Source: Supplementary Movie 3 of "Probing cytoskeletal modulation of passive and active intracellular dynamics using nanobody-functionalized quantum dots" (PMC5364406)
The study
The authors deliver quantum dots (QDs, small bright fluorescent particles) into living COS-7 cells by electroporation and track them, to learn how the cytoskeleton affects passive and motor-driven movement inside cells.

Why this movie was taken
It is part of the test of QDs coated with a nanobody that binds GFP, meant to link them to GFP-tagged motor proteins. The cell expresses a constitutively active, truncated kinesin-1 fused to GFP (KIF5B-GFP-FRB; cyan), which decorates microtubules, so the cyan lines are kinesin-1-labelled microtubules. QDs carrying the anti-GFP nanobody are yellow. No drug treatment is mentioned. It is a single-panel, two-colour TIRF view of a small region of one cell, so only the zone near the coverslip is seen. Recorded as a stream at 20 frames per second; the printed clock runs from 0.0 to 29.9 s over 300 frames, about 0.1 s per frame in this file. Scale bar 1 µm.

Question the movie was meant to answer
How do the nanobody-coated QDs behave over time, and how do their positions and any movements relate to the kinesin-1-labelled microtubules?

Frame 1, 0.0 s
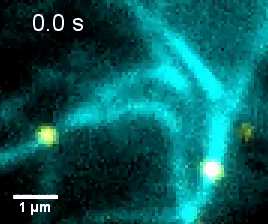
Kinesin-1 is a two-headed motor that uses ATP to step along microtubules, normally toward the plus end, which in most cells points to the periphery. This COS-7 cell makes a truncated KIF5B without the autoinhibitory tail, so the motor can engage tracks without cargo, and its GFP tag is the handle that the QD's nanobody should grip. Motor-bound QDs should dwell on microtubules and may be carried in directed runs, typically near 1 µm/s for kinesin-1 in other work, whereas unbound QDs should wander through the cytoplasm. A QD can also bind several motors, or become stuck.

At the start, kinesin-1 outlines several curved, converging microtubules or small bundles. Its uneven signal may reflect bundling, a preference for certain microtubules (kinesin-1 favours stable, modified ones in other studies) or track height above the coverslip. The haze between tracks probably includes unbound motor. One bright QD coincides with the most heavily decorated track, and another lies on the line of a fainter one, where its labelling dims. A third, weaker QD sits beside the network with no clear track beneath it, perhaps deeper in the cell or blinking. Overlap fits motor attachment but cannot prove it, and one frame cannot show whether any QD is moving.

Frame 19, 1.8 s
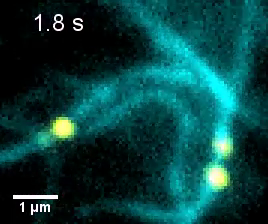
Kinesin-1 is probably hauling QDs here: a dim QD appears on the fainter track and runs along it for roughly 0.8 µm in the last 0.9 s, close to kinesin-1 speed and too persistent for easy diffusion. It follows a brighter QD that advanced the same way, about 0.4 µm at half that speed, then paused where the track meets the wider network. A microtubule crossing or track switching could stall a motor, but the cause isn't visible.

On the heavily decorated track, attachment looks less stable. A bright QD moves briefly along it, a bright QD then sits between tracks, and by 1.2 s two QDs lie on the track. One creeps onward in the original direction while the other stays nearly put. Detachment, diffusion and rebinding fits, though blinking makes identities uncertain. The weak outlying QD had approached this track by 0.3 s and may be the stationary one. The microtubules also bend sideways, so small QD shifts could be passive.

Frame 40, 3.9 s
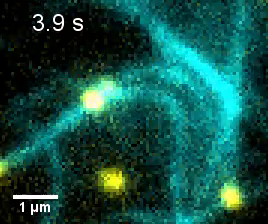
Kinesin-1 probably restarts the paused QD on the fainter track, so the earlier stall was temporary. The bright QD follows the curved microtubule for about 0.9 µm, averaging roughly 0.5 µm/s. It alternates slow phases with bursts of 0.7 to 0.9 µm/s, then stops again by 3.6 s. Several bound motors, or drag from obstacles, could make progress this uneven; part of the shift is the microtubule itself bending. By 3.2 s a dimmer QD sits ahead and advances too, perhaps the former follower having overtaken, although its identity was lost. At 3.9 s another QD appears farther back on the same track.

On the heavily decorated track, the brighter QD vanishes, by blinking or leaving the thin illuminated layer. The remaining one, if it is the same particle, works onward about 1 µm but swings on and off the microtubule, as with loose attachment or repeated rebinding.

Between the tracks, a smeared QD appears and wanders without a consistent direction, as expected of an unbound, diffusing particle.

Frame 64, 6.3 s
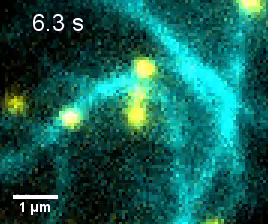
Kinesin-1 is probably now moving several QDs the same way along one track. The clearest runner is the QD that had just entered at the rear of the fainter track: it follows the curve for about 1.9 µm in 2.4 s, averaging 0.8 µm/s. Ahead, the paused QD apparently restarts, and by 4.7 s three QDs are in line. The third may be the wandering QD captured from the cytoplasm, since it was drifting toward this track and then disappeared from the gap.

The leader reaches the heavily decorated track at 5.5 to 5.9 s. Its QD signal then fades while a bright GFP spot stays in place, so it is probably blinking on a motor cluster rather than gone. The next two bunch up near the end of the visible track, suggesting a local obstacle. The front one stays there; the rear one loses the strong GFP overlap it had at 5.9 s and by 6.3 s is smeared about 0.6 µm off the track, as expected if it let go of its motors.

QDs on the track often coincide with extra GFP signal, while the wanderers show little, which supports motor binding. One such wanderer, beside the track, moves forward, then back, without following it.

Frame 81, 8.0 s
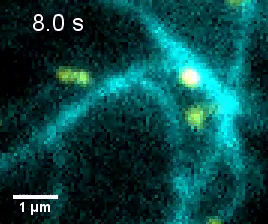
Kinesin-1 probably carries a QD from one track to the next here. The QD that had waited at the end of the fainter track crosses the gap at about 0.7 µm/s. It slows as it meets the heavily decorated microtubule by about 7.2 s, then turns and follows it, covering roughly 1 µm in all. So steady a crossing suggests it stayed attached, perhaps on a poorly labelled segment or with motors reaching across to the neighbouring track. Its overlapping GFP signal strengthens on the second microtubule, consistent with several bound motors. Ahead of it, the dim, GFP-rich leader is still on this microtubule and moves roughly 1 µm toward the bend.

Behind it, the QD at the rear advances about 0.5 µm in 0.7 s, dimming on the way. At 7.1 s a GFP-poor spot lies about 0.3 µm off the track instead, so it probably detached.

The QD that had just left the fainter track offers the contrast: it jumps backward, then up to 0.8 µm forward in 0.3 s, faster than kinesin-1 usually walks, and keeps changing direction. Diffusion fits best, although at 7.2 to 7.5 s it lingers at a faint curved microtubule with some GFP overlap, perhaps through transient binding. Another off-track QD, beyond the fainter track, also reverses.

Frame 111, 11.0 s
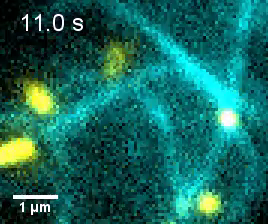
Kinesin-1 probably still drives the QD on the heavily decorated track: it covers about 0.8 µm in the first second, close to motor speed, and its GFP overlap persists. Near the bend, where several microtubules meet, it closes on the dim leader and a wandering QD comes in, so their signals merge by 9.0 s. From 9.4 to 10.0 s the spots shift back and forth with little GFP overlap; at 10.1 s a QD is on the track again with strong overlap, and it advances about 0.3 µm in the last 0.5 s. Detachment and rebinding fits, but identity is lost in the merger. A QD leaves the bend and is about 1 µm away within 0.1 s, past the junction, at 9.9 s: diffusion, not walking. From 10.3 s a dimmer, GFP-rich QD separates from it there and moves about 0.6 µm along a branch at near motor speed.

Beside the fainter track, one QD halts on it at 8.5 to 8.7 s with strong GFP overlap, and by 9.0 s a GFP-poor signal sweeps an arc over 1 µm long. A QD dwells there again from 9.7 to 10.0 s, then wanders off. Both suggest brief capture, though two wanderers could be exchanged.

Two bright QDs enter from the rear. The upper, GFP-poor one jumps back and forth, as in diffusion; from 10.3 s the lower advances about 0.5 µm in 0.7 s along the fainter track's line, perhaps as new motor cargo.

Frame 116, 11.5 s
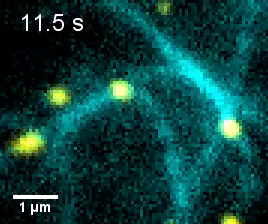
Kinesin-1 probably captures a wandering QD here. The smeared, GFP-poor particle beside the fainter track is replaced within 0.1 s by one on it, about 0.7 µm away, a jump that fits diffusion but not walking. It sharpens, gains strong GFP overlap and advances only about 0.2 µm by 11.5 s, mostly early. Perhaps it bound motors already on the microtubule and is slow to pull away, though a different QD entering the illuminated layer remains possible. Brighter GFP-poor QDs nearby argue against bleed-through.

The GFP-rich QD at the bend creeps another 0.25 µm beyond the heavily decorated stretch, so the junction slows it without stopping it. Of the rear pair, the upper QD runs parallel to the fainter track at about 0.9 µm/s, perhaps on a poorly labelled microtubule; the lower approaches the track's end at roughly half that.

Past the junction, a GFP-poor QD jumps up to 0.55 µm per 0.1 s and reverses, consistent with diffusion without stable attachment.

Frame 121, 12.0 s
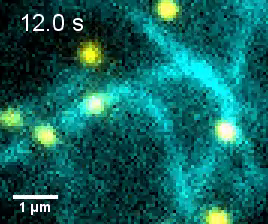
Kinesin-1 attachments now appear to fail as well as form, since two QDs leave their paths. The one captured on the fainter track holds still until 11.7 s, then appears about 0.6 µm away beside the microtubule, dimmer and with less GFP overlap. By 11.9 s it is on the track again, farther back, with strong GFP overlap, and it stays there. If this is one particle, it probably unbound, diffused and was recaptured, so the earlier binding was brief.

The upper QD continues its run for about 0.2 s, then jumps roughly 0.7 µm sideways and loses most of its GFP overlap. Detachment fits, perhaps leaving the motors behind on the microtubule.

The lower QD proves to be two overlapping particles. One advances about 0.35 µm, near 0.7 µm/s, slowing at the end; the other drops back, then wanders.

At the bend, the GFP-rich QD stalls, and its small sideways shift accompanies bending of the microtubule, so it is probably passive.

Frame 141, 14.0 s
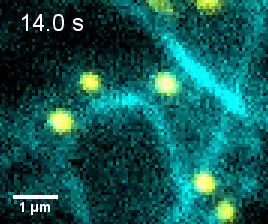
Kinesin-1 probably pulls the recaptured QD out of its pause. At 12.1 s its bright signal gives way to a faint spot about 0.4 µm ahead on the track. That spot moves on and gains GFP contrast, reaching about 0.3 µm farther by 12.5 s, when the QD is bright again. The first shift is too fast for walking, so it may have slipped along the track or been replaced by a dim neighbour; the rest fits a blinking QD carrying a motor cluster. The bright QD then covers about 1 µm in 1.5 s and enters the gap toward the heavily decorated track, repeating an earlier QD's route.

The bend was also only a temporary stall. Its QD creeps at about 0.4 µm/s until 13.3 s, then moves at roughly 1 µm/s down a faint branch, so it probably switched microtubules. Meanwhile the curved, heavily decorated microtubule or bundle straightens, perhaps because a restraint or motor load was released.

At the rear, the QD I called wandering runs parallel to the fainter track at about 0.9 µm/s until 12.7 s, smears backward at 12.8 s, pauses from 13.0 to 13.4 s, then runs about 0.7 µm in 0.6 s. Despite weak GFP overlap, this suggests transport on a poorly labelled microtubule, broken by a brief detachment. Its neighbour averages only about 0.25 µm/s.

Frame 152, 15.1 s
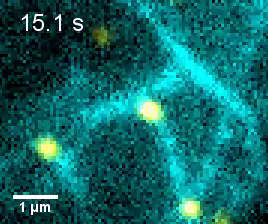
Kinesin-1's hold on the QD in the gap probably fails as it changes tracks. The GFP-rich QD smears at the upper end of the heavily decorated microtubule by 14.4 s. Then a dimmer, GFP-poor QD retreats while pale signal lingers on the track, as if some motors stayed behind. A dim QD then wanders off by 15.1 s; two are briefly visible, so identity is uncertain.

The upper rear QD lands on the fainter track around 14.4 s and gains GFP overlap, suggesting capture, but slips back by 14.7 s. The bright QD about 1.1 µm ahead at 14.9 s is either another particle or this one after detachment, since that needs over 5 µm/s. Decorated microtubule now bridges the gap, supporting a poorly labelled segment as the earlier crossing route.

The lower rear QD first jumps backward, then covers about 0.5 µm in 0.7 s toward a newly visible segment, probably under motor power. Beyond the bend, the branch QD continues at roughly 0.6 µm/s.

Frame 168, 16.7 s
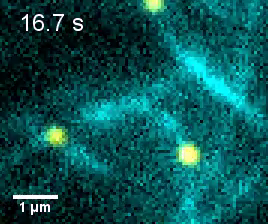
Kinesin-1 is probably carrying the bright QD in the clearest run yet. It covers about 1.3 µm in 1.6 s at a steady 0.7 to 1.1 µm/s, with strong GFP overlap throughout. It was therefore not simply loose, whichever of the two origins I suggested is right. It leaves the junction with the fainter track and takes the descending microtubule rather than the bridge to the heavily decorated one, so not all cargo takes the same route. That microtubule bows sideways by roughly 0.3 µm around the QD. Motor pulling between neighbouring tracks could bend it, but so could general microtubule motion.

The lower rear QD gains only about 0.3 µm, mostly by 15.6 s, while the segment beside it swings in a similar direction. It is probably tethered and displaced passively for now.

The branch QD leaves the field, still moving near motor speed, and the dim GFP-poor wanderer is lost. A GFP-rich QD enters near the upper extension of the heavily decorated track, possibly fresh cargo.

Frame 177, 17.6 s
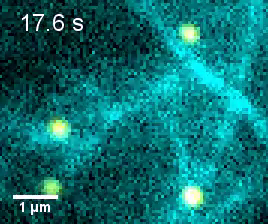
Kinesin-1 is probably driving at least two QDs at full motor speed. The bright QD keeps following the descending microtubule, covering about 0.95 µm in 0.9 s with GFP still overlapping it, and eases only slightly at the end. The run that began at the junction has therefore lasted over 2 µm. Several motors sharing the load could sustain this, since one can let go while others hold on.

The QD that entered at the upper edge also moves persistently forward, about 1 µm at near 1.1 µm/s. It runs parallel to the heavily decorated microtubule but roughly 0.4 µm to one side, so it probably uses a poorly labelled neighbour.

The rear QD shifts only about 0.2 µm while the segment beside it moves and blurs, so it still looks tethered. Below it, a new QD jumps about 0.5 µm in 0.2 s, reverses sideways, then advances about 0.4 µm more steadily. Diffusion followed by capture is possible, but its apparent GFP gain is weak evidence because the whole GFP channel also brightens.

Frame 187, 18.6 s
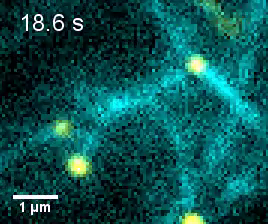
Kinesin-1 is probably bringing the upper QD onto the heavily decorated microtubule. The QD runs at about 0.9 µm/s until 18.1 s, then slows to roughly 0.5 µm/s as it meets that track where the fainter one joins it. Its GFP overlap persists, so a crowded junction or a change of track could explain the slowing. The two paths converge, partly because the microtubule shifts toward the QD, so the "parallel" track I proposed may simply feed into this one.

The lower rear newcomer now looks captured: it covers 0.8 µm in 1 s without reversing, along the line of the fainter network. Its neighbour moves less than 0.1 µm, which supports tethering. The bright QD on the descending microtubule is reaching the field's edge, still advancing at about 0.6 µm/s.

A GFP-poor QD at the upper edge shows the contrast. It shifts about 1 µm in 0.2 s, smears within single frames and doubles back, as expected of diffusion without motors.

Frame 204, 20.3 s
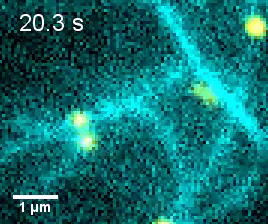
Kinesin-1 drives the QD along the heavily decorated microtubule, then probably loses it. The QD covers about 0.4 µm in 0.6 s, nearing 0.9 µm/s at the end, then by 19.4 s lies about 0.7 µm away with little GFP overlap. Jumps of up to about 0.9 µm with reversals follow, as in diffusion; at 20.3 s it is smeared beside the track, not clearly recaptured. The microtubule drifts sideways by roughly 0.1 to 0.2 µm, but gradually, both before and after the release, so nothing here shows that this QD was bending it.

The rear QD I called tethered was only paused: from 19.4 s it advances about 0.6 µm in 0.9 s. Its neighbour gains 0.5 µm by 19.4 s, then nearly stops. They converge where two faint branches appear to join the main track, so both probably have tracks, and the crossing may slow them.

The QD at the lower edge stops advancing and drifts sideways about 0.6 µm. A bright, GFP-poor QD near the upper edge moves back and forth without following a track.

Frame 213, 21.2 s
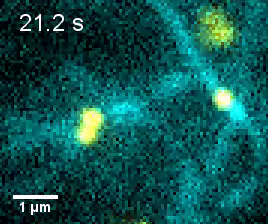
Kinesin-1 probably recaptures the QD it had lost. The dim, smeared, GFP-poor particle beside the heavily decorated microtubule gives way by 20.4 s to a compact QD with strong GFP overlap, about 0.2 µm away and on the track. It dwells there until 20.6 s, then advances about 0.45 µm by 21.2 s in the same direction as before, at roughly 0.75 µm/s. The short wait could reflect weak engagement before stepping starts. Release, diffusion, rebinding and renewed transport thus plausibly form one cycle, if this is the same particle.

The two rear QDs draw together, from about 0.55 to 0.35 µm apart. The upper gains only about 0.3 µm toward the brighter segment ahead and the lower about 0.2 µm, which suits slow, obstructed transport where their branches meet.

The bright upper QD drifts slowly until 20.6 s, then jumps up to 0.5 µm in 0.1 s and reverses. It comes near the decorated microtubule without binding visibly, so proximity alone does not ensure capture. Its broad, dim spot at 21.2 s suggests rapid movement or a change in depth.

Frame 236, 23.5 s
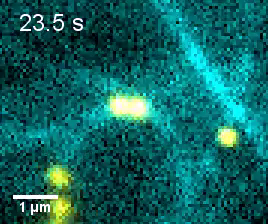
Kinesin-1 probably frees the two rear QDs from their slow spot, so obstruction where their branches meet was temporary. As a pair they advance at about 0.3 µm/s until 22.4 s, then nearly twice as fast. Their alignment swings onto the decorated microtubule, and by 23.1 s they merge into one spot. At 23.5 s one lies about 0.4 µm ahead, suggesting a burst near 1 µm/s while the other holds back, so they are probably not fixed together. Rising GFP overlap fits motor engagement, although the better-labelled segment contributes.

The recaptured QD slows to about 0.4 µm/s, then leaves the heavily decorated track near its branch point after 22.4 s. It moves about 0.6 µm in 1.1 s without reversing, toward the faint descending branch. That favours a track switch over free diffusion, but its GFP overlap falls, so detachment with motors left behind remains possible.

The GFP-poor upper QD jumps more than 0.5 µm in one 0.1 s step and sharpens at the upper end of the heavily decorated track at 21.5 s. By 21.7 s it is smeared and moving again, so any binding was very brief; it is last seen at 21.9 s. Two other GFP-poor QDs appear at the rear by 23.5 s, probably diffusing in.

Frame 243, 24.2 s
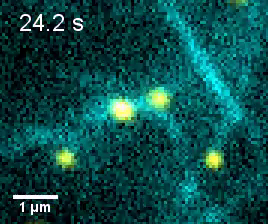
Kinesin-1 probably did switch the recaptured QD onto the faint descending branch. The QD covers about 0.6 µm in 0.7 s without reversing, speeding up to nearly 1 µm/s, which makes the free diffusion I left open unlikely. A weakly labelled segment now links it to the heavily decorated track, so low GFP overlap need not mean the motors were lost.

The two merged QDs separate from about 0.4 to 0.9 µm. The leader moves at roughly 0.7 µm/s and takes the bridge toward the heavily decorated track, whereas the earlier bright QD descended from this junction. The follower barely moves despite strong GFP overlap, perhaps because its motors are stalled or pull on competing tracks.

At the rear, I was probably wrong to call both GFP-poor QDs diffusing. The upper climbs about 0.4 µm at near 0.6 µm/s toward a faint branch, dimming briefly as if blinking, so it may be carried. The lower slips back to the field's edge.

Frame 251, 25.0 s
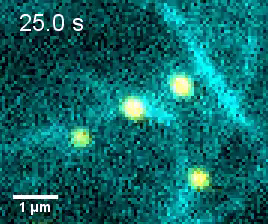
Kinesin-1 is probably driving three QDs at once on separate branches, all at a similar pace and without reversing. The leader crosses the gap at a steady 0.7 µm/s and is now about 0.6 µm from the heavily decorated microtubule, repeating the bridge route. The rear QD matches this speed, climbing about 0.55 µm to meet the fainter track; that supports my revised view that it is carried rather than diffusing.

The QD on the faint descending branch runs at about 0.9 µm/s until 24.7 s, then slows by roughly half and veers toward the microtubule descending from the junction. Slowing on contact with a second track again fits motors engaging both microtubules, or a physical obstacle.

The follower was paused rather than stuck: it barely moves until 24.6 s, then creeps at about 0.4 µm/s. Its strong GFP overlap through the pause suggests bound motors that were held back. It now approaches the fork, with its route still undecided.

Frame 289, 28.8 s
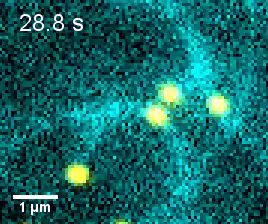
Kinesin-1 probably carries two QDs to a shared bottleneck. The leader reaches the heavily decorated microtubule at about 0.8 µm/s, then slips back about 0.3 µm by 26.1 s as the track shifts. It advances again, and from 27.5 s covers about 0.6 µm along it before pausing. Its dimming at 28.2 s may be blinking, because a bright QD remains there afterward.

The rear QD climbs steadily at about 0.5 µm/s while the follower only creeps, closing their gap from about 1.3 to 0.5 µm by 27.6 s. The two then draw together until they overlap as one spot at 28.2 s. From 28.4 s they separate, and by 28.8 s they lie about 0.6 µm apart, one toward the bridge and the other toward the descending microtubule, probably choosing different routes, though identities are lost.

The branch QD joins the descending microtubule and runs about 0.85 µm by 26.1 s, at near 0.8 µm/s. At 26.2 s it is suddenly about 0.4 µm off this path, and it then wanders as a dim, smeared, GFP-poor particle until at least 27.0 s, suggesting detachment. A GFP-poor QD later advances 0.85 µm in 1.3 s near the rear, through weakly labelled transport or diffusion.

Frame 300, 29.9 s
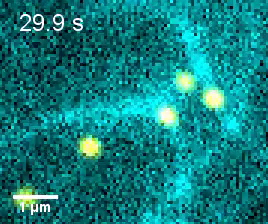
Kinesin-1 probably keeps all three leading QDs bound, but stepping is held up where the tracks meet. One of the pair advances along the bridge route by about 0.45 µm in 0.5 s, then stops by 29.4 s just short of the heavily decorated microtubule. Its partner gains only about 0.2 µm at the fork, so its descending route remains unconfirmed. The QD already on the heavily decorated track slips back about 0.15 µm, probably carried by the shifting microtubule. All three stay compact, barely move and keep some GFP overlap, which favours stalled motors over detachment, though the labelled tracks beneath them contribute to that signal.

The GFP-poor QD behind them creeps until 29.5 s, then advances about 0.5 µm in 0.4 s toward the fainter track and gains GFP overlap. This favours weakly labelled transport, though so short a burst cannot exclude diffusion. A rear newcomer instead jumps about 0.4 µm in 0.2 s and then veers sideways, which fits diffusion.

Across the movie, nanobody-coated QDs apparently alternate between diffusion, capture, kinesin-speed runs and pauses, often near microtubule junctions.

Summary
Constitutively active kinesin-1 walks along microtubules, and its GFP tag can be gripped by the nanobody on a QD. A bound QD becomes cargo; an unbound one diffuses. From about 1 s, QDs followed the curved tracks at roughly 0.5 to 1 µm/s, with pauses. The clearest runs came at 3.9–6.3 s (1.9 µm along the fainter track) and 15.1–17.6 s (over 2 µm down the descending microtubule). GFP-poor QDs instead jumped and reversed. Some changed state: QDs probably detached at 6.3 and 26.2 s, a wanderer was probably captured at 11.0–11.5 s, and another QD probably detached at 19.4 s, diffused, rebound by 20.4 s and moved on by 21.2 s. Several QDs slowed where tracks met, then continued or changed track, at 7.2, 13.3 and 23.5–24.2 s. By 29.9 s, three QDs with GFP overlap were held up near the junction. Blinking, mergers and limited TIRF depth make some identities uncertain.

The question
The movie answers this partly. It clearly shows two behaviours: directed runs along kinesin-1-labelled microtubules, with GFP overlap (3.9–6.3, 15.1–17.6 and 20.6–21.2 s), and irregular movement off the tracks (8.7–11.0 and 18.1–18.6 s). The speeds match single truncated kinesin-1 motors in COS cells, which average 0.83 µm/s and 0.91 µm per run (PMC2749942). Capture, release, pausing and track switching are probable (11.0–12.0, 19.4–21.2 and 22.4–24.2 s). Position alone is a weak guide: QDs can pass near a track without binding, and some directed movement follows weakly labelled or unseen paths. The movie has no control with uncoated QDs or inactive motor, so it supports nanobody–GFP attachment to kinesin-1 without proving it, and cannot give motor number, though runs over 2 µm hint at several motors.

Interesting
Junctions may act as bottlenecks and sorting points. QDs slowed there, and from the same fork one descended (15.1–16.7 s) while another took the bridge (24.2–25.0 s). Motors may engage two tracks, or obstacles may block them. I am moderately sure of the pauses, less of the cause. Super-resolution microtubule imaging with varied motor number per QD would test this.

Sustained runs shared one direction along each track, suggesting these microtubules have aligned plus ends. I am fairly sure for this small region, since kinesin-1 is plus-end directed. EB3 comets imaged alongside QDs would test polarity.

A microtubule bowed by about 0.3 µm near moving cargo (15.1–16.7 s), but another drifted only gradually, without a step, when its QD was released (19.4 s). Motor load could bend tracks, but so could general cytoskeletal motion: another movie of this study shows kinesin-1-decorated microtubules bending with no QDs shown. I am unsure. Comparing bending with and without attached QDs, using an independent microtubule label and a non-stepping kinesin mutant, would separate these.

